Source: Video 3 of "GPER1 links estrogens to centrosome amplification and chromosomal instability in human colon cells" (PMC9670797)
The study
The authors expose human colorectal cancer lines and a normal colon epithelial line to low concentrations of estrogenic substances (17β-estradiol, bisphenol A, diethylstilbestrol) and examine centrosomes, mitosis and chromosome numbers.

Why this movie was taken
It belongs to a live-imaging set comparing mitosis in cells given solvent (DMSO), an estrogenic substance or low-dose nocodazole. Here, asynchronously growing HCT116 colorectal cancer cells were treated with 10 nM diethylstilbestrol (DES) for about 40-45 h before imaging, and treatment continued during filming. Cells express GFP-tagged histone H2B (green), which marks chromosomes; spindle and centrosomes are not labelled. Single panel, widefield microscope, 40x objective, z-steps of 2 µm; how the z-planes were combined is not stated. Images were recorded every 2 min for 8 h; this file has 37 frames, apparently an excerpt, with no printed clock. Scale bar 5 µm.

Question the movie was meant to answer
How do the chromosomes of a DES-treated cell behave as it goes through mitosis, and how long does this take?

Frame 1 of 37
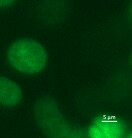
These are HCT116 colorectal cancer cells, a near-diploid line with about 45 chromosomes, in which H2B-GFP is built into nucleosomes and so reports where the DNA is and how tightly it is packed. In a normal mitosis the chromosomes condense, the nuclear envelope breaks down, and microtubules from two centrosomes capture sister kinetochores and bring them to the cell's equator. The spindle checkpoint holds back anaphase until kinetochores are attached, but it detects merotelic attachments poorly, where one kinetochore is bound to both poles, so such chromosomes can lag. After some 40 h in 10 nM DES, the question is whether chromosomes still align and separate cleanly, and on what schedule. Centrosomes and spindle are unlabelled, so their state can only be inferred from chromosome behaviour.

At the start, the isolated cell appears to be still in interphase: its H2B fills a smooth oval nucleus about 12 µm across, nearly evenly, with only a few slightly denser patches and no separate chromosome threads. The continuous, rounded outline suggests the nuclear envelope is intact, though slight defocus could hide the earliest condensation. The large nucleus would fit G2, probably shortly before mitotic entry, but H2B alone cannot establish that. Its neighbours also appear to be in interphase, though several are out of focus or cut off; the brighter one may simply carry more H2B-GFP.

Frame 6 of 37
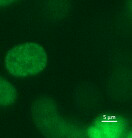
The isolated cell is probably entering prophase. Over about 10 min, if the file keeps the 2-min interval, its even chromatin has given way to a fine mottle, most clearly in the last two frames, with denser grains inside and along the nuclear edge and darker gaps between them. Condensin and mitotic kinases normally drive this compaction, folding the replicated DNA into separable chromosomes, many of which stay against the envelope at first. The larger dark areas may be nucleoli, which hold little H2B. The nuclear edge sharpened over the same frames, so better focus accounts for part of the new texture, and the adjacent nucleus is drifting out of focus, so its smoothness is no fair comparison. The step-by-step coarsening fits condensation, but so far it is modest.

The envelope is probably still intact, because the chromatin keeps a continuous oval boundary. The nucleus has lengthened to about 14 µm and gained a shallow dent on its lower edge; centrosomes or microtubules pushing on it are one possible cause, but neither is labelled. Nothing yet distinguishes this from ordinary mitotic entry.

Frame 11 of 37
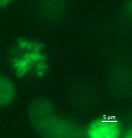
The cell has broken down its nuclear envelope and is now in prometaphase, with its chromosomes exposed to the spindle. Compaction coarsened sharply within a continuous nuclear rim at frame 7. By frame 8 most of the oval outline had collapsed into clumps, with a smooth remnant only on the right flank, placing breakdown between those frames, about 6-8 min ago at 2 min per frame.

The chromosomes did not gather into one ring. For three frames (8-10) they lay in three arms about 120° apart, meeting at a filled centre as a Y with a chromosome-poor pocket between each pair, and have since regrouped into a brighter oblique mass with branches above and below. Microtubule asters normally clear such spaces around spindle poles, so three lasting pockets are what a tripolar arrangement would produce. In the study's DMSO example the chromosomes instead form a hollow ring that becomes a plate within about 4 min, whereas a bisphenol A cell described by its authors as transiently multipolar passes through a similar three-armed stage. One pocket opened near the earlier dent, which makes a centrosome there more plausible. The poles are unlabelled, and a tilted bipolar spindle could still look similar. This early, the absence of a single plate is at most a few minutes' lag.

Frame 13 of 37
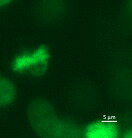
The cell is now congressing its chromosomes: within about 4 min most of them have moved from scattered arms into one dense oblique plate about 13 µm long. The upper branch thinned by frame 12 and is no longer separate by frame 13, while the lower branch nearer the left end also merged. This probably reflects kinetochores becoming attached to both sides of the spindle; for polar chromosomes, CENP-E helps start that journey.

A dominant plate means the spindle now acts mainly as a bipolar one. It does not argue against an earlier multipolar stage, because in colorectal cancer cells most multipolar prometaphase spindles become bipolar before anaphase by merging poles [PMC2719800]. Alignment is incomplete: the plate is kinked and flared at its right end, and a dim arc of chromatin loops below it around a chromosome-poor pocket. Those chromosomes may still sit around a pole, possibly an extra one, but a low-dose nocodazole cell from the same study shows a similar one-sided loop, so the loop alone does not identify an extra pole; a tilted part of the plate would also look similar. Any unattached kinetochores there should keep the checkpoint active. At roughly 10-12 min after envelope breakdown, anaphase is not yet overdue.

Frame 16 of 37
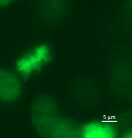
The cell is clearing most of its remaining off-plate chromatin, in line with late congression. The arc below the plate first broadened into fine strands, then opened by frame 15 into a thread about 6 µm long on the right and a tapered projection on the left. The thread is no longer visible in frame 16. It was probably one or a few chromosomes that reached the plate. Polar chromosomes in human cells congress at about 1.5 µm/min [PMC5372006], or 3 µm in one interval, so a thread this long must also have shortened, moved faster, or partly left focus.

The separate strands make late-aligning chromosomes likelier than a tilted part of the plate. Chromatin on both sides of a pocket would fit chromosomes around a pole, but its disappearance suggests that any extra pole has lost influence or joined another, or that this was an ordinary pole all along.

Alignment is still imperfect: a short tail projects from the left end, and the plate is kinked and thick at both ends. The tail could be an unaligned chromosome or a trailing arm. No anaphase has begun 16-18 min after envelope breakdown, so the checkpoint is probably still on. The study's DMSO example had nearly all its chromosomes in one plate within about 6 min of breakdown, so the last chromosomes here are late by comparison, though overall mitosis is not yet prolonged.

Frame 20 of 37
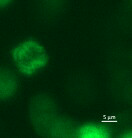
The cell completed its alignment and then entered anaphase. The tail at the left end of the plate persisted through frame 18 but merged by frame 19, leaving a straighter, more compact plate with few protrusions, close to a proper metaphase. Any extra pole therefore did not prevent alignment, though merotelic attachments could remain hidden in such a plate.

By frame 20, within one interval, the bar has opened into a dimmer chromatin ring about 11 µm across with a hollow centre. Its two brighter arcs face each other across the former plate, about 6 µm apart along the spindle axis, with dimmer chromatin closing the sides. This is most likely early anaphase, 24-26 min after envelope breakdown: sister centromeres have been pulled apart while long arms at the edges still span the gap. The DMSO example shows the same ring in the single frame between its plate and its two separated sets, so the joined edges are not in themselves a defect. A plate tipped to face the viewer would also look hollow, but it would have to turn 90° in 2 min and would not favour arcs parallel to the old plate.

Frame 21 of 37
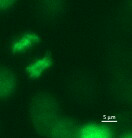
The cell is in full anaphase: two roughly parallel chromatin plates, each about 9 µm long, now lie 9-10 µm apart with a clear gap between them, separated almost exactly along the normal to the former metaphase plate. Anaphase began between frames 19 and 20, about 22-26 min after envelope breakdown, so the checkpoint was satisfied without arrest. APC/C then normally activates separase, which cuts the cohesin holding sisters together, while kinetochore fibres shorten and the spindle elongates. The sets moved from about 6 to over 9 µm apart in one interval, a separation rate of roughly 1.7 µm/min.

Two sets of similar size moving apart mean the segregation is functionally bipolar, though clustered extra poles remain possible. No chromosome is visible in the midzone. A faint projection of about 2 µm points from the right end of the lower set toward its sister, most likely a long trailing arm, as the DMSO example's anaphase sets also show, but a lagging chromosome from a merotelic attachment could look the same.

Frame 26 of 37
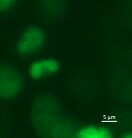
The daughters are in telophase: segregation has stopped and their chromosomes are fusing into nuclei. The two sets were nearly 10 µm apart by frame 22 and have hardly moved apart since, so chromosome movement was essentially over within about 6 min of anaphase onset. The projection from the lower set shrank in frame 22 and was gone by frame 23, which favours a trailing arm over a persistent laggard. No bridge or separate chromatin body is visible, though one outside the sampled focus could be missed.

The ragged chromosome masses became smooth and dimmer, as expected when Cdk1 substrates are dephosphorylated, chromatin loosens and envelopes reform; the envelope itself is unlabelled. The lower set has bent into a kidney shape, hollow away from its sister, probably around its spindle pole. The upper set looks broader and dimmer from frame 25; since daughters normally decondense together, tilting or defocus probably contributes. Whether cytokinesis has finished cannot be seen.

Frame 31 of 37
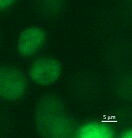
Both daughters are rebuilding interphase nuclei, with decondensing chromatin spreading into rounder, smoother bodies. The lower kidney-shaped mass became a dimmer, nearly filled oval by frame 27, then rounded slowly to about 10 by 8 µm. So large a change in one interval probably includes some tilt or refocusing. Nuclear swelling normally follows envelope sealing and protein import through new pores, so a working envelope is likely, though unlabelled. The darker patch left in this nucleus may be the remains of its poleward hollow or a reforming nucleolus.

The upper daughter narrowed and sharpened in frame 27, supporting orientation or focus as the cause of its earlier breadth. It stayed waisted through frame 29, then filled out, so this was one folded nucleus rather than two. The nuclear centres moved slightly apart, from about 10 to 11 µm, while the clear gap between the nuclei narrowed from nearly 5 to about 3.5 µm, so growth of the nuclei, not their approach, closes it.

No micronucleus or bridge is visible 22-24 min after anaphase onset, but small gains or losses of chromosomes cannot be judged from H2B.

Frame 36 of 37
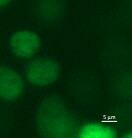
Both daughters are completing their return to interphase, rebuilding rounded nuclei from flattened telophase masses. The upper nucleus filled out gradually from a slanted oval to nearly round, about 9 µm across, as expected when chromatin loosens and protein import swells a sealed nucleus. The lower one briefly showed a narrower, brighter kidney profile in frames 32-33, then regained its roughly 10 by 8 µm oval by frame 35. Chromatin is unlikely to recompact and relax in a few minutes, so this was probably a still-flattened nucleus tilting or sampled at another focus. The notch again faced away from the sister, which makes its dark patch more likely a leftover poleward hollow than a nucleolus.

The nuclear centres stay about 11-12 µm apart while the gap narrows further, so the nuclei are still growing toward each other, and no bridge or micronucleus is visible 32-34 min after anaphase onset. This DES-treated cell therefore passed from early disorder through grossly balanced division without arrest; a transient spindle defect or small chromosome imbalance remains possible.

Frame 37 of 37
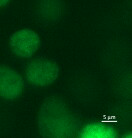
The daughters did not change visibly in these last 2 min, so both appear settled as early G1 nuclei. The upper one remains nearly round, about 9 µm across, and the lower one a 10 by 8 µm oval. Their slightly different grain is no larger than the flicker between frames. Chromatin now fills both evenly, with no bridge or micronucleus visible 34-36 min after anaphase onset.

On a 2-min interval, this DES-treated cell took about 22-26 min from envelope breakdown to anaphase, without arrest. The study's DMSO example took about 16-22 min, and in other work untreated HCT116 cells averaged 23 ± 6 min from rounding to anaphase [PMC2719800], so any delay is small. Its chromosomes were briefly arranged in three arms around several pockets, a stage the DMSO example lacks, then aligned late and separated into two sets with similar H2B content. In colorectal cancer cells, extra poles that merge into a bipolar spindle can leave merotelic attachments, seen as lagging chromosomes in anaphase [PMC2719800]; none was visible here. A transient multipolar stage is the likeliest reading, but the poles are unlabelled, chromosomes cannot be counted, and one cell set against one control cannot show a DES effect.

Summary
Chromosomes condense, lose their envelope and attach to spindle microtubules. The checkpoint normally delays separation until kinetochores are attached. At 2 min per frame, and counting frame 1 as 0 min, this cell's chromatin was faintly mottled by 10 min and clearly condensed at 12 min, and its nuclear outline collapsed at 12-14 min, marking envelope breakdown. Its chromosomes first lay in three arms around chromosome-poor pockets (14-18 min). By 24 min most lay in one plate, with an arc of chromatin outside it (frame 13). The arc cleared by 30 min and the last tail by 36 min, giving a compact metaphase plate. Anaphase began at 36-38 min: frame 20 shows opposing sister sets about 6 µm apart, still joined at their edges, and by 40 min they lay 9-10 µm apart. Separation was essentially over by about 42 min. Between about 44 and 52 min the chromatin smoothed and dimmed, and by 72 min it filled two rounded nuclei of similar size, about 11.5 µm apart, consistent with resealed envelopes and early G1. Spindle, envelope and cytokinesis were not seen directly.

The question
The movie answers the descriptive question clearly for this one cell, but the effect of DES only partly at best. The chromosomes went through a three-armed, then one-sided prometaphase (frames 8-16), reached a compact plate (frame 19), and separated into two sets with similar H2B content, without a visible persistent laggard, bridge or micronucleus (frames 20-37). Envelope breakdown to anaphase took 22-26 min, and to smooth telophase masses about 36-38 min. The study's DMSO example took about 16-22 min to anaphase and its low-dose nocodazole example about 22-26 min, so this cell was at most a few minutes slow and did not arrest. The clearer difference is in arrangement: the DMSO cell went from a hollow ring to a single plate within about 4 min, with no three-armed stage, while this cell still had chromatin off the plate 14-16 min after breakdown. These times assume the files keep the 2-min interval. Single examples cannot establish a DES effect, and H2B cannot reveal the gain or loss of one chromosome.

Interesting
1. Chromosomes held a Y of three arms about 120° apart for three frames (8-10) before forming one plate. A bisphenol A cell described by its authors as transiently multipolar passes through a similar stage, and the DMSO cell does not. Three poles that later merged would explain it, and such merging can create merotelic attachments [PMC2719800]. Confidence is moderate, as a tilted bipolar spindle could look similar. Imaging labelled centrosomes and tubulin live, in DES and DMSO cells, would separate these.

2. The last chromosomes to align formed a loop on one side of the plate, around a pocket, and then a 6 µm thread (frames 13-15). They may have been held around one pole, ordinary or extra, before congressing. The low-dose nocodazole example shows a similar one-sided loop, so altered microtubule dynamics without an extra pole could also produce it. Confidence is moderate for late-aligning chromosomes and low for the cause. Kinetochore and centrosome markers with faster imaging would test it.

3. The lower daughter kept a notch facing away from its sister until about frame 32. Chromatin may have wrapped around its spindle pole, delaying local filling of the nucleus. A DMSO daughter shows a similar notch in late anaphase, so this is probably ordinary. Confidence is moderate for a poleward hollow and low for its cause. Markers for centrosome, lamin and nucleoli would test this.

